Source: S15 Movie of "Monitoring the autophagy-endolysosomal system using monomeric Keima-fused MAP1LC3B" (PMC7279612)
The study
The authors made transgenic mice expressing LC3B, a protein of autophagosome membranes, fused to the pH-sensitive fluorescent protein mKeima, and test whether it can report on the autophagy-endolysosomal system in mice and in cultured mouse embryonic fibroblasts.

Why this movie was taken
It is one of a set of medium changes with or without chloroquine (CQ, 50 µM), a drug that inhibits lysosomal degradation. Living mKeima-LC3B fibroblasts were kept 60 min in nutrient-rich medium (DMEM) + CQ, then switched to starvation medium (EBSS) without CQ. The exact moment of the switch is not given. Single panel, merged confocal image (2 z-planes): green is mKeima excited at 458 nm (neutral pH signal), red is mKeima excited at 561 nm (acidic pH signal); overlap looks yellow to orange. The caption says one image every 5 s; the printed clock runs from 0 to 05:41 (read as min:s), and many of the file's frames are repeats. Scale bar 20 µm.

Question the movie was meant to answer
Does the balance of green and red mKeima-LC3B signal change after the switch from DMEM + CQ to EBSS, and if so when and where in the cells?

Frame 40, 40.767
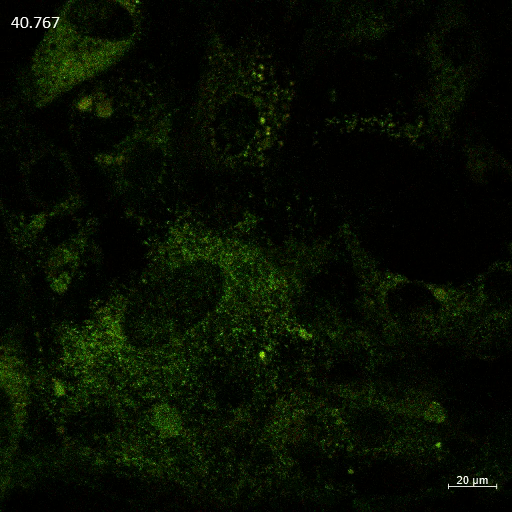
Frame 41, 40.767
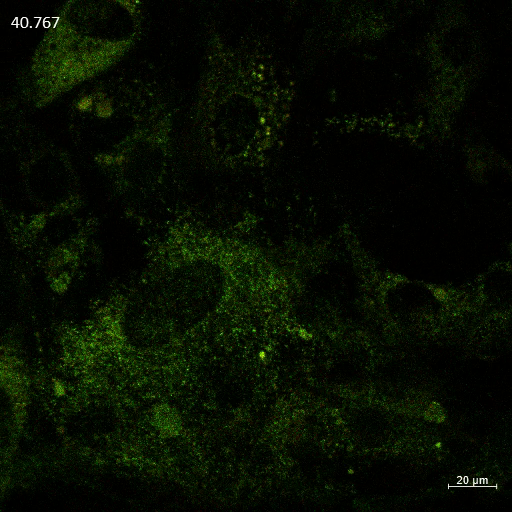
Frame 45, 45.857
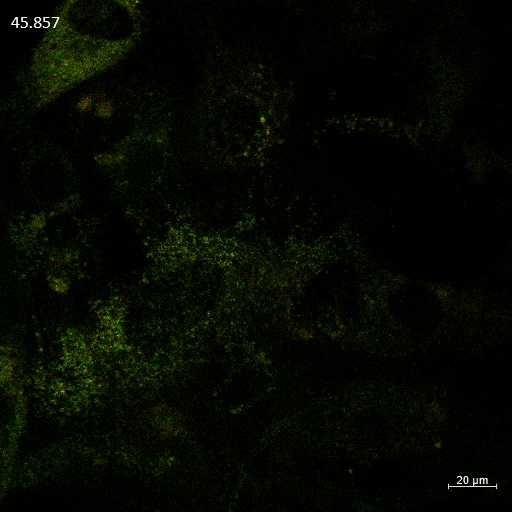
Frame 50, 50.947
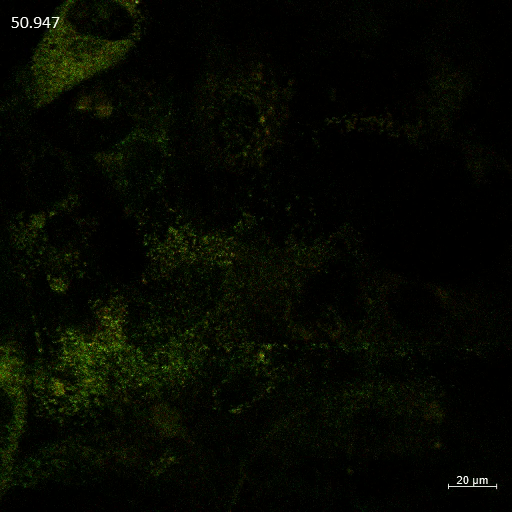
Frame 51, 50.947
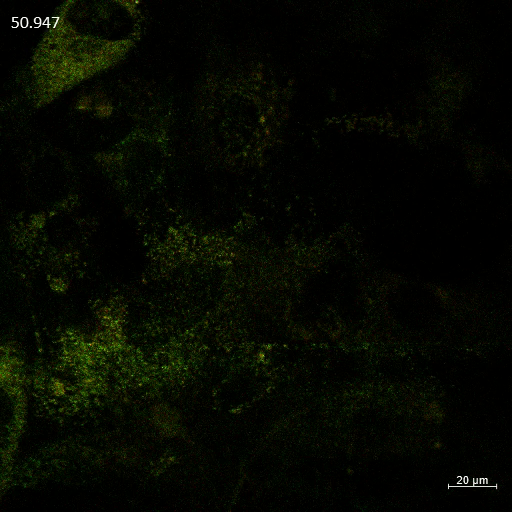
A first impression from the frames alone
Diffuse cytoplasmic mKeima-LC3B shifts toward its acidic signal as strongly as the compartments, within tens of seconds, and stays shifted. Frames: the smooth cytoplasm of this cell is neutral-dominated through 40.767, leans acidic from 45.857 and is stable from about 01:36 to the end, with little loss of brightness. Established knowledge: the acidic mKeima signal is normally read as delivery to lysosomes, but soluble LC3B in the cytosol should not meet lysosomal pH, and macroautophagy cannot deliver most of a cytosolic pool in under a minute. Inference: either cytosolic pH falls after the switch (the two media can differ in buffering, bicarbonate/CO2 balance, sodium-proton exchange and amino acids), or the excitation balance changes for an optical reason. By my notes, the companion EBSS + CQ movie lacks the shift. If that is biological, chloroquine as a permeant base may also buffer or alkalinise the cytosol, so the reporter would be reading cell-wide pH rather than autophagic flux.

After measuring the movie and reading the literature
Acid-side reporter shift spans the whole cell
When cells were switched from medium with chloroquine to starvation medium, a pH-sensitive tag meant to report on recycling vesicles moved to its acid reading in all ten labelled regions measured, including one smooth cell, so it may be reporting cell-wide pH rather than vesicle acidity, which remains untested.

No file measures cytosolic pH independently, so what follows supports a cell-wide shift but only infers cytosol, and its cause is unseen.

The tag is read as a vesicle reporter: green when neutral, red when acid. The first reader saw one evenly labelled cell turn red-leaning as strongly as the grainy compartments. That holds. Its red/green ratio stays near 0.52 until 40.767 s, reaches 1.46 by 01:36 and remains there to 05:41, with red doubling and green falling by a quarter. All 10 labelled regions shift, about 2.3-2.8-fold, as do all 5 pixel classes from diffuse to punctate, 2.4-2.6-fold, with half-times within 3 s. A dim nuclear area shifts less, 1.7-fold.

An optical cause is unlikely. Red rises as green falls, a DMEM-to-DMEM switch on what appears to be the same field is nearly flat, and fixed cells placed in EBSS look unchanged while fixed cells at pH 4-6 shift diffusely (S3 Fig). A green body in S4 failed as a control, since its ratio moved with the cells. Autophagic delivery is too slow: S4 reverses within one or two 4 s frames.

The paper reads the lumen of LC3 vesicles, about pH 5 in starvation. I lean, at about even odds, to soluble or cytosol-facing reporter: mKeima-LC3-I is the main band, puncta in drug-free DMEM are barely more acid than their surroundings, and diffuse pixels match punctate ones in 3 of 3 other movies that shift. A reviewer already called the ten-second reversal strange and a possible artefact; the authors had no mechanism.

Several results go against me. Cells kept in chloroquine do not respond to EBSS (S16), though bicarbonate and amino acids change as in S15. Chloroquine on starved cells moves the field about five-fold in about a minute (S13), at least 0.68 pH unit in an ideal model, hard for a 50 uM base acting on cytosol, and puncta lag slightly there. The smooth cell keeps weak texture, so unresolved vesicles remain possible.

Medium acidity and bicarbonate are known to move cell pH, a Keima mutant is an intracellular pH sensor, and glutamine removal acidifies lysosomes. The nearest paper is the source itself; only the regional comparison is added. Untagged mKeima or a pH dye through the same switch, with and without chloroquine, would decide.

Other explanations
1. Vesicle lumens by V-ATPase, as the paper says, with smooth areas as unresolved vesicles. About 30%. For: LysoTracker overlap and inner-side shifts in Airyscan (text); CQ reverses and blocks it; texture in the smooth cell and over the central nucleus (CV 0.17 and 0.41). Against: soluble band dominates; diffuse and punctate pixels shift alike; the authors' reply says LysoTracker did not change with the switch.
2. Cytosol and vesicles shift together. About 16%; not separable here.
3. Optical cause (phenol red, laser balance, focus, bleaching). About 3%. Against: red rises while green falls; same-medium switch nearly flat; fixed cells in EBSS look unchanged (S3 Fig G); S16 flat; faint patches in the same field do not shift, though they were picked for not shifting and are near background. Going the other way: a green body in S4 that I tried as a fixed-colour control did change ratio like the cells (0.46, 0.69, 0.36), by its red signal with green nearly constant, so it is no control.
4. Rebound acidification after CQ washout. Minor: washout into DMEM gives only x1.23, and S4 shifts without CQ.
5. Autophagic delivery. Below 1%: too fast, and reversed in one or two 4 s frames in S4.

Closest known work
Nearest: PMC7279612 (opened), the same data, which assigns the shift to vesicle lumens. What is left as new is only the comparison of diffuse, punctate and smooth regions and the doubt it casts on that reading.
PMC3892890 (opened at Keima passages): review; an mKeima point mutant, pHRed (A213S, pKa 7.8), is a ratiometric intracellular pH sensor. Same principle, different protein; no autophagy reporter or medium switch in the passages read.
PMC3126813 (opened at passages): lower extracellular pH lowers cytosolic pH in MCF-7 cells, to 7.06-7.17 within 5 min at pH 6.2-6.6. Same kind of effect, smaller and slower.
PMC11496273 (opened at passages): lower bicarbonate at constant CO2 usually lowers intracellular pH; neurons.
PMC9819001 (opened at passages): fibroblasts and MEFs; glutamine-derived ammonium raises lysosomal pH by >0.5 and glutamine removal lowers it. Lysosomes, over longer times.
PMC7900406 (opened at passages): review of CQ and compartment pH; no measured cytosolic shift by CQ in the passages read.
PMC8732932 (opened): keyword search for Keima, cytosolic pH or this paper found nothing.

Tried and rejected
Bleaching, saturation, focus loss and global channel rescaling do not explain the ratio. Repeated frames were removed before measuring. The nuclear areas were tried as cytosol-like tests but are weak: grain light from above and below is likely (CV 0.41), the smooth cell's nuclear area doubled in brightness in S1 through focus or movement (R 8.8->19.2), and one dim nucleus shifted only 1.7-fold. The S4 green body failed as a fixed-colour control because its ratio changed. In S13 puncta lag (83.1 against 74.6-77.8 s). S1 appears to be the same field as S15 (correlation 0.81 at a one-pixel offset): the smooth cell reads 0.84 in DMEM, 0.53 after CQ and 1.45 in EBSS. Not run: a segmented count of whole cells, and any independent pH test.

